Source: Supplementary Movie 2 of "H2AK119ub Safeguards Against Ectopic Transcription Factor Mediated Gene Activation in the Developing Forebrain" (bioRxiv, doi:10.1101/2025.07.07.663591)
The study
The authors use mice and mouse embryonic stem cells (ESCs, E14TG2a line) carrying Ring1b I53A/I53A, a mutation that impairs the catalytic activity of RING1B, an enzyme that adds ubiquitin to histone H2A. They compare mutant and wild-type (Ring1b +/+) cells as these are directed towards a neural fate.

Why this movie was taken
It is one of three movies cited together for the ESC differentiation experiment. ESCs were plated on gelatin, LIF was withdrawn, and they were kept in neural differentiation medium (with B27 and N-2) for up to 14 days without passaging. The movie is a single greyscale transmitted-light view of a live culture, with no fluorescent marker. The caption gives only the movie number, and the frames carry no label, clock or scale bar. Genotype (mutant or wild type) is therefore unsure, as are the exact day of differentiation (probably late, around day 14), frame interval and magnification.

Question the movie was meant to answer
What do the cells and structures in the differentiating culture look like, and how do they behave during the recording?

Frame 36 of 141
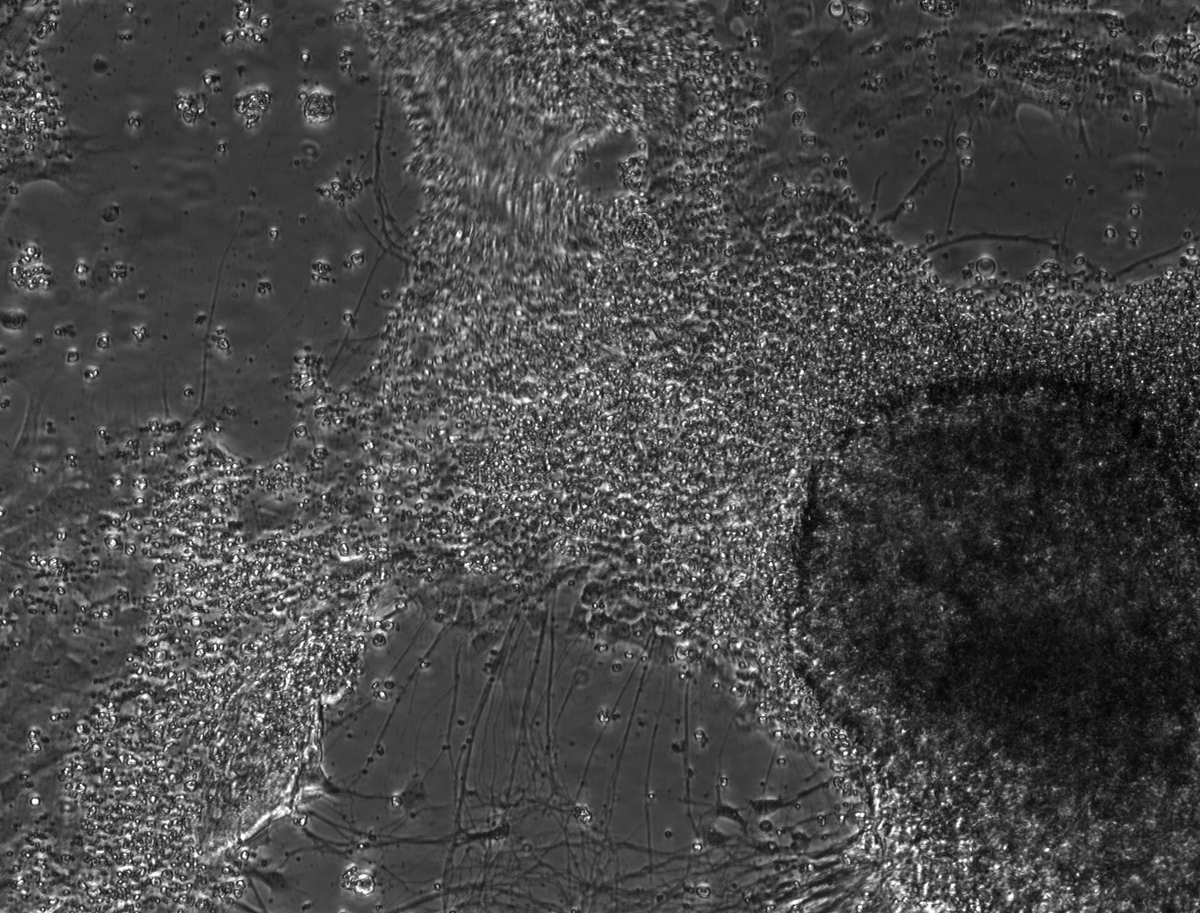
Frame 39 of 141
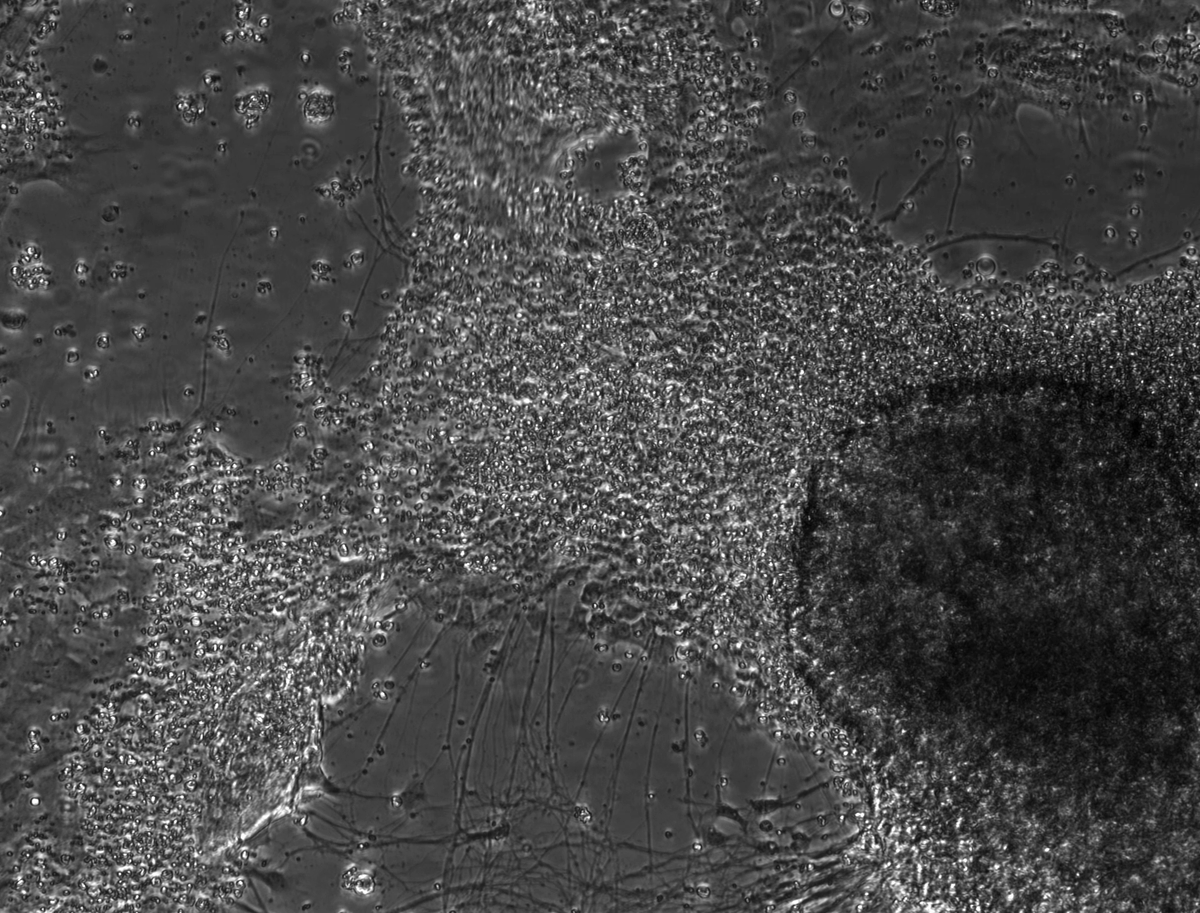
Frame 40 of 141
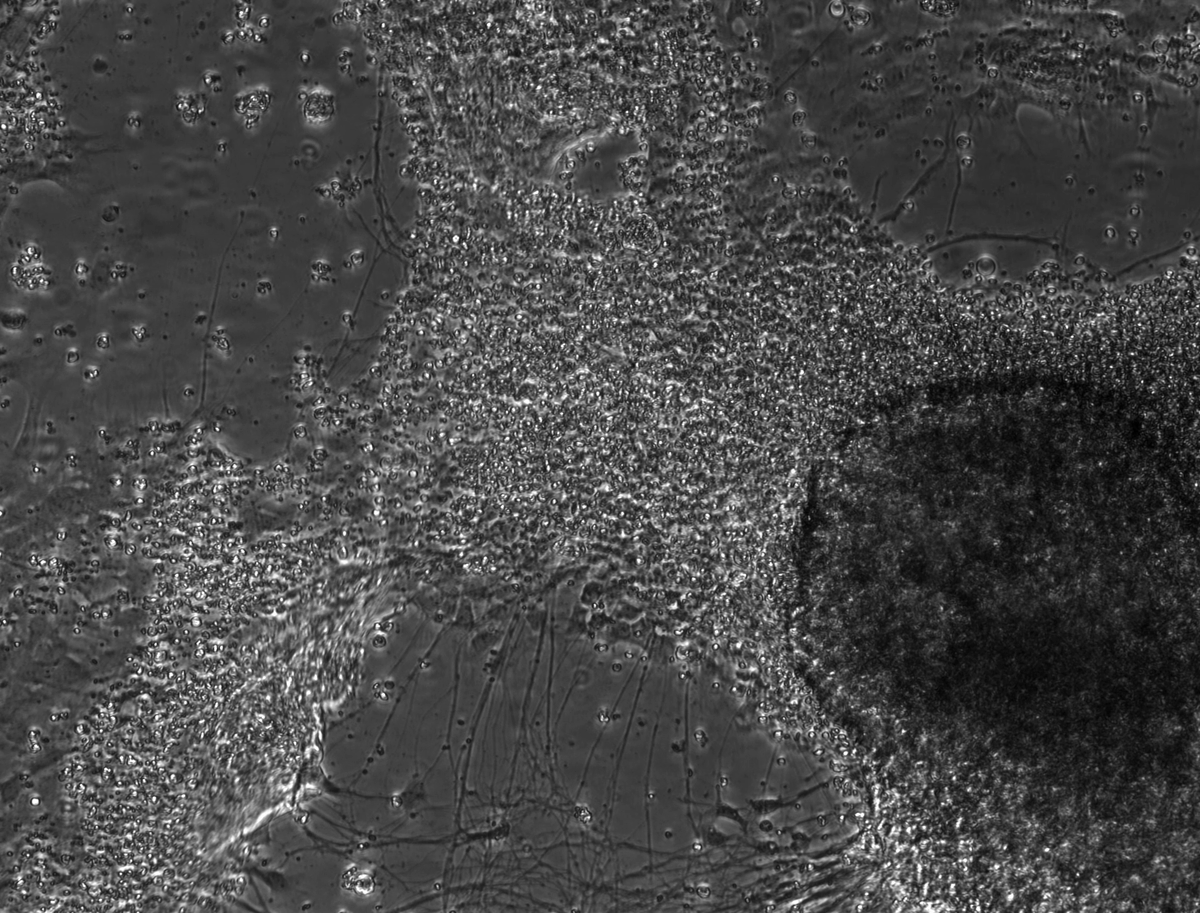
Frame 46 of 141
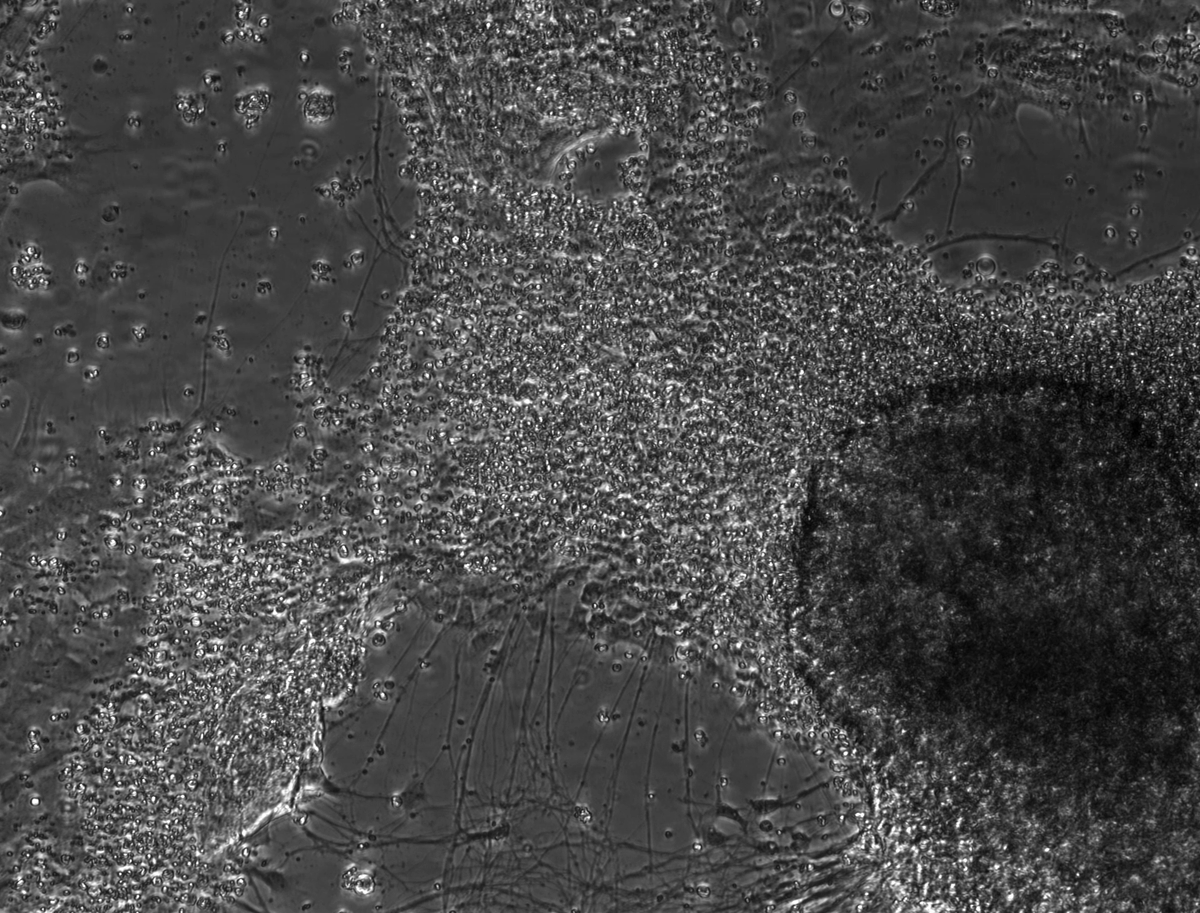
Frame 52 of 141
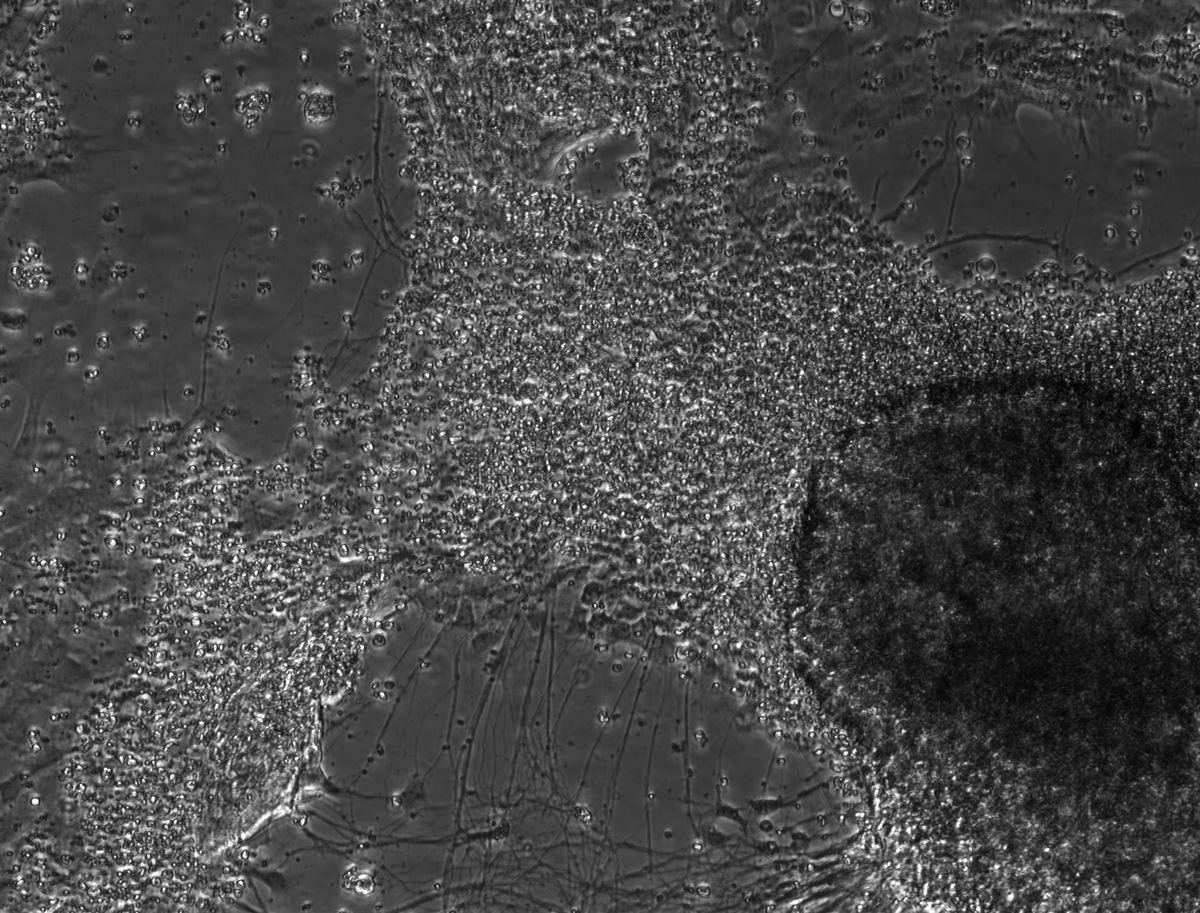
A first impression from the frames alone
Repeated muscle-like beating inside a culture directed to a neural fate. Seen: packed cells that are sharp at frames 33, 77 and 117 smear into long streaks along the arm at frames 36, 78 and 121, and the sheet later recovers its resting pattern. Presumed neurites are present in the same field. Established: neural progenitors, neurons and glia do not normally make fast, tissue-wide, reversible twitches, whereas muscle lineages do, and PRC1 helps silence non-neural developmental genes. Inference: some cells have taken a muscle-like, possibly cardiomyocyte-like, fate. Weakened H2AK119ub could permit this, but genotype is not labelled, and ESC cultures can also produce stray mesoderm without any mutation.

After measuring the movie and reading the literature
Heart-like beating in a nerve-directed stem cell culture
A sheet of mouse stem cells being steered towards nerve cells really does twitch like heart muscle, as the source paper already reports for its mutant cells; in all three twitches of this movie the lower part of the sheet moved about four frames after the upper part.

What cannot be tested comes first. The file carries no genotype, clock or stain, and none of the three movies is a quiet control. So cell identity and the role of the mutation rest on the paper, not on these pixels.

The motion itself is plain. In three of three events, part of a packed cell sheet jumps and springs back. The top of the arm moves up to 12.7 pixels against a resting scatter of about 0.05 pixel, while the neurite-crossed gap, dark aggregate and right-hand sheet stay within 0.35 pixel. The streaks are motion blur. The clip is not looped, and drift cannot move one band beside still tissue.

The first reader saw one twitching area. There are two. Of 95 blocks tracked through all three events, 65 move early, 29 late and one edge block in between. The lower part follows by 4.06, 4.01 and 4.05 frames, although the interval changed from 42.0 to 42.9 frames. Two parts joined by a slow link would explain this. Against a firm claim: there are only three beats, at least one late block was inconsistent by up to 2.8 frames, and the upper beat tugs the junction by about a pixel, so stretch could be the trigger. The delay in seconds is unknown.

Beating appears in both other movies, three beats in movie 1 and nine timed in movie 3. The two-part lag appears in neither: 111 of 115 blocks in movie 1 lie within one frame, and 45 moving blocks in movie 3 span -0.5 to 0.7 frame.

The paper already reports this. It describes 'large clusters of cells with spontaneous contractile properties that resembled cardiomyocytes' in Ring1b I53A/I53A cultures and not in wild type, citing these movies. Bulk RNA shows Myl3, Gata4 and cardiac-muscle genes raised in mutant cultures. Activating Gata6, Sox7 and Snai1 in wild-type cells gives cobble-stone cells and Myl3, though beating is not reported for them. I found no sarcomere stain, count of beating areas or motion trace, including in Figs S4 and S5. Muscle-like beating is therefore seen; cardiac identity is likely; dependence on the mutation is the authors' uncounted statement.

Nearest paper opened apart from the source: human RNF2 mutant cells make mesenchyme during neural differentiation. Delayed beating of linked cardiomyocytes is known too.

Verdict: observation confirmed; the interpretation is the paper's own and only partly testable here. What remains new is a small lag in one movie.

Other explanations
A. What moves the sheet: stage shake, medium flow, focus or encoding (<1%). For: streaks and one near-duplicate frame. Against: confined motion beside still tissue, different directions in neighbouring blocks, 3 of 3 events.
B. Identity: skeletal or smooth muscle instead of cardiac (about 11%). For: no protein stain; striated muscle GO term. Against: regular self-paced coupled beats; Myl7, Mybpc3, Gata4 and Gata6 in the plotted set.
C. Cause, given cardiac-like cells: stray mesoderm or a line difference not due to the mutation (about 25%). For: ESC cultures can do this; one mutant line is described beside its parent; no wild-type count or rescue found. Against: authors report none in wild type across replicates.
D. Lag: stretch from the upper beat triggers the lower (about 15%); for, 1 px tug beforehand; against, none direct. Independent pacemakers (<5%); against, lag spread 0.05 frame while interval changed 0.9 frame, but only 3 beats. One smooth slow wave (<5%); against, 94 of 95 blocks fall in two groups.

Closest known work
Nearest, source preprint 10.1101/2025.07.07.663591 (opened): same finding, same movie. Left as new: only the measured two-part beat.
PMC12363927 (opened by keyword): catalytically impaired RNF2 (human RING1B), low H2AK119ub, neural differentiation of human ESCs; same lineage leak, but to TWIST1+ mesenchyme; no beating in matched passages.
PMC3123623 (opened by keyword), nearest for the lag: cardiomyocytes joined by fibroblasts beat together with delay, under 0.1 ms direct and 11 ms through two fibroblasts. Same kind; differs in being engineered, electrical and single-cell scale.
PMC10630410 and PMC5954019 (opened by keyword; abstracts read): loss of RYBP or PCGF5 disturbs neural differentiation of ESCs, RYBP loss derepressing non-neural genes; no beating found.
PMC4204901 (opened by keyword): PRC2 and lineage fidelity; only a reference-list match. PMC8178324 (opened by keyword): cluster beating synchrony; no delay result matched.
PMC8421500, PMC5610324 (abstract openings only): EZH2/PRC2 loss and meso-endoderm genes in ESCs.

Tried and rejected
Loop, exact duplicates, drift, brightness flicker and defocus: rejected. A check stopped on an unsupported tracking option after printing movie 1 and 3 data; tracking rerun in a check. A check's summary for the main movie used a zero set by one outlier block (31.25) and so misfiled blocks and inflated lag sd to 2.1; redone from the saved onsets with fixed upper-arm onsets in a check. Its per-event histograms and movie 1 and 3 results stand. Movies 1 and 3 as still controls: rejected, both beat. Threshold crossings in blocks with 0.1-0.2 px amplitude are noise and ignored. Movie 3 block TL crossed at irregular times against its neighbours in a check (for example 19.4 against 18.5); whole-trace lags in a check stay within 0.7 frame. Earlier wording 'fixed lag about 4.1' narrowed to 4.01-4.06 (block-choice range up to 4.35). My first probability of 92% for mutant cardiomyocytes as one claim was split and lowered. Searches for wild-type beating in N2B27 neural culture and PRC2-loss beating gave no direct match in titles and openings.

